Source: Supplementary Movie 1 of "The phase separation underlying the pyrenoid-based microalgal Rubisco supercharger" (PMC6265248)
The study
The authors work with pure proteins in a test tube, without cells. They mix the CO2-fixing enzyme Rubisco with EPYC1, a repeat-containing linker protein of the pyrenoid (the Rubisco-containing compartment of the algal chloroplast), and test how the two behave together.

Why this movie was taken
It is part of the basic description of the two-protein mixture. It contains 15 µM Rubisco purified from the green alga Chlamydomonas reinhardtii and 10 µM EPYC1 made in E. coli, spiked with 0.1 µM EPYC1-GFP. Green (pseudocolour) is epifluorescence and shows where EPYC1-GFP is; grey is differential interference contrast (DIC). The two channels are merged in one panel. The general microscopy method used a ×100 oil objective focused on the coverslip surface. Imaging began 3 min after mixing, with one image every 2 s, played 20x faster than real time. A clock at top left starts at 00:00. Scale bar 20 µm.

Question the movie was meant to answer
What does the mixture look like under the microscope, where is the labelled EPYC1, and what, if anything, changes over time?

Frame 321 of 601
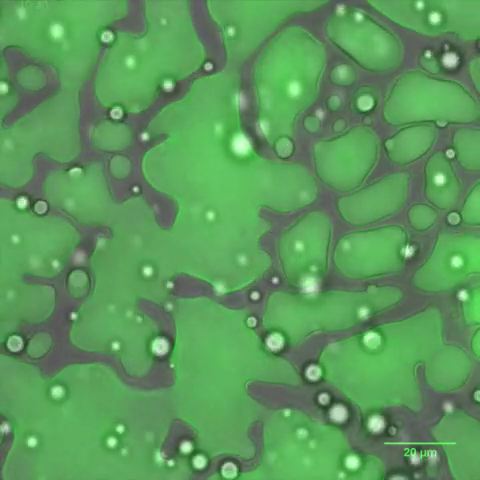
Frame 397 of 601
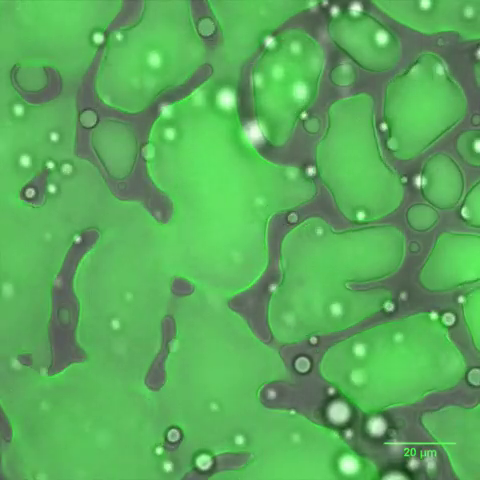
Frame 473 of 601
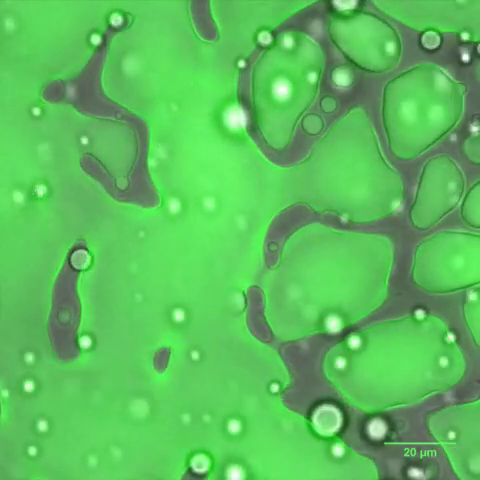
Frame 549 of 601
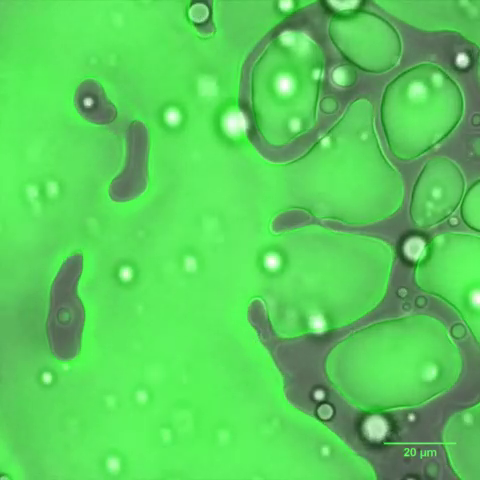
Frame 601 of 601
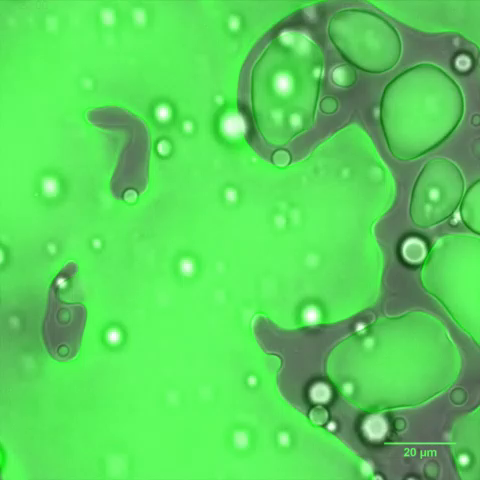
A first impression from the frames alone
Two perched droplets may have fused with each other, while the product still did not fuse with the film. Seen: from about frame 343 to 446 two bright blurred bodies sit a few micrometres apart here. By frame 463 only one is visible, close to the midpoint between them, and it stays almost still to frame 601, about 4.6 min. My notes followed a single spot and missed this. Inference: if the pair coalesced, the droplets were fluid and fusion-competent, so the less-fluid-clump explanation weakens. The block would then lie between droplet and film, such as a trapped buffer layer, an aged or differently composed film surface, or a support holding the droplet up. Alternatives: one blob joined the film while the other moved, or one lay hidden behind the other. Intermediate frames are not shown.

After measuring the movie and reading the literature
The droplet joined the sheet, not its neighbour
Of two droplets said to have merged while resting on a protein-rich liquid sheet, one actually spread into the sheet over about 8 seconds and the other drifted about 5 µm to near the spot between them, although a few other pairs in the movie do look as if they merged above the sheet.

Two limits come first. The movie has one focal plane, so whether any droplet touches the sheet cannot be tested, and green is clipped in the bright bodies, so protein amounts cannot be compared.

In this mixture, protein-rich droplets settle on glass, spread and join into a continuous liquid sheet, while later droplets appear above it as bright blurred spots. The first reader saw two such spots become one near their midpoint and suggested that they had fused with each other but not with the sheet.

The before-and-after picture is right; the event is not. Droplet A grows brighter at 445-447, becomes a ring with a flat in-focus centre at 449, a wide flat disk at 451, and a fading disk spreading in the sheet by 453-459. The grey level at its centre drops from 220 to 98 within about 12 s while its rim travels outward. Droplet B stays separate, drifts about 5 µm, and is no larger afterwards; its brightness dips and recovers. No neck links them. This is what the first reader said would refute the idea.

Joining the sheet is not unusual here. Of 36 long-lived spot tracks that ended, 10, including A, end in the same flat disk, judged by eye. So the sheet is not closed to droplets in general.

Fusion above the sheet also seems to happen, but in other pairs. Four show a bridge. In three a single bright spot remains: on the neighbouring island, where it lasts about five minutes to the end; earlier across the channel, where the product is B itself and lasts nine minutes; and late at the left. In the fourth the product joins the sheet within seconds. Against a clean fusion, the island pair loses grey signal after merging, though that signal is lens brightness. Overlapping blur is not wholly excluded.

The simplest cause of the wait is a thin buffer layer that must drain and break; this is inferred. B's drift may follow flow as A emptied, but B had begun to creep earlier.

The paper states that droplets coalesce and cites this movie, with examples in Fig. 1c and Supplementary Fig. 2e. Its z-stacks show single droplets only. I found no account of droplets waiting above the sheet. The nearest opened paper reports oil droplets that rest on their own bulk phase before joining. What remains new is slight: a few long-resting droplets in this protein system, cause untested.

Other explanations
1) A and B fused (first reader): under 3%. For: final spot near their midpoint. Against: A flattens at sheet level while B is separate; no neck; B does not grow.
2) A moved out of focus or away: under 3%. Against: it comes into focus, broadens and leaves a spreading rim in the sheet.
3) One hidden behind the other: under 1%; two separate bodies up to 451.
4) Solid clumps or dust: unlikely for A, which spread within seconds, and for B, formed by an apparent bridging fusion. The other bodies were not tested.
5) A sheet surface closed to all droplets: rejected, 10 of 36 links joined. A slow or local barrier is not excluded for B (548 s) or the inner droplet (296 s).
6) The other fusions are overlapping blur: 10-15%. Against: bridge, then one spot, in 4 of 4.
7) B pinned at the channel edge or not touching the sheet: possible; height unknown.

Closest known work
Nearest: PMC11140758 (opened, passages): fluorocarbon-oil droplets rest on an interface of the same oil for seconds until the water film ruptures; times scatter and depend on surface charge, with no coalescence at pH 11. Same: a droplet waits on its own bulk phase, then joins. Differs: oil in water, no protein, shorter waits. Left as new: only that something similar is visible in Rubisco-EPYC1, with minutes-long persistence.
PMC6265248 (source, opened): same system, fusion reported; no waiting time.
PMC11788481 (opened, passages): simulated condensates with slowly exchanging stickers do not merge; here droplets do fuse.
PMC10586374 (opened, passages): condensates wet common glass; surface coatings.
PMC11053090 and PMC8811844 (abstracts only): condensate surface charge; FUS condensates with arrested coalescence.
Memory lead, not found: colloid-polymer droplets draining and rupturing at their own interface.

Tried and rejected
Integrated GFP before and after: impossible, green is clipped. Grey excess in fixed boxes is disturbed by passing droplets; the inner pair FALLS from about 42,900 to 28,000-32,800, which goes against simple mass conservation in that fusion unless the grey lens signal is not additive. Peak tracking gave two peaks for B at 463, where the channel edge crosses the blur; replaced by a centroid. Spot lifetimes were not used as a waiting-time distribution: links start at 201, include channel droplets and can break or switch identity (several of the 36 simply broke). Centre-grey drop alone cannot tell sheet fusion from moving away, so endings were judged by eye. Only every second frame is decoded. Movie 2 has no sheet.

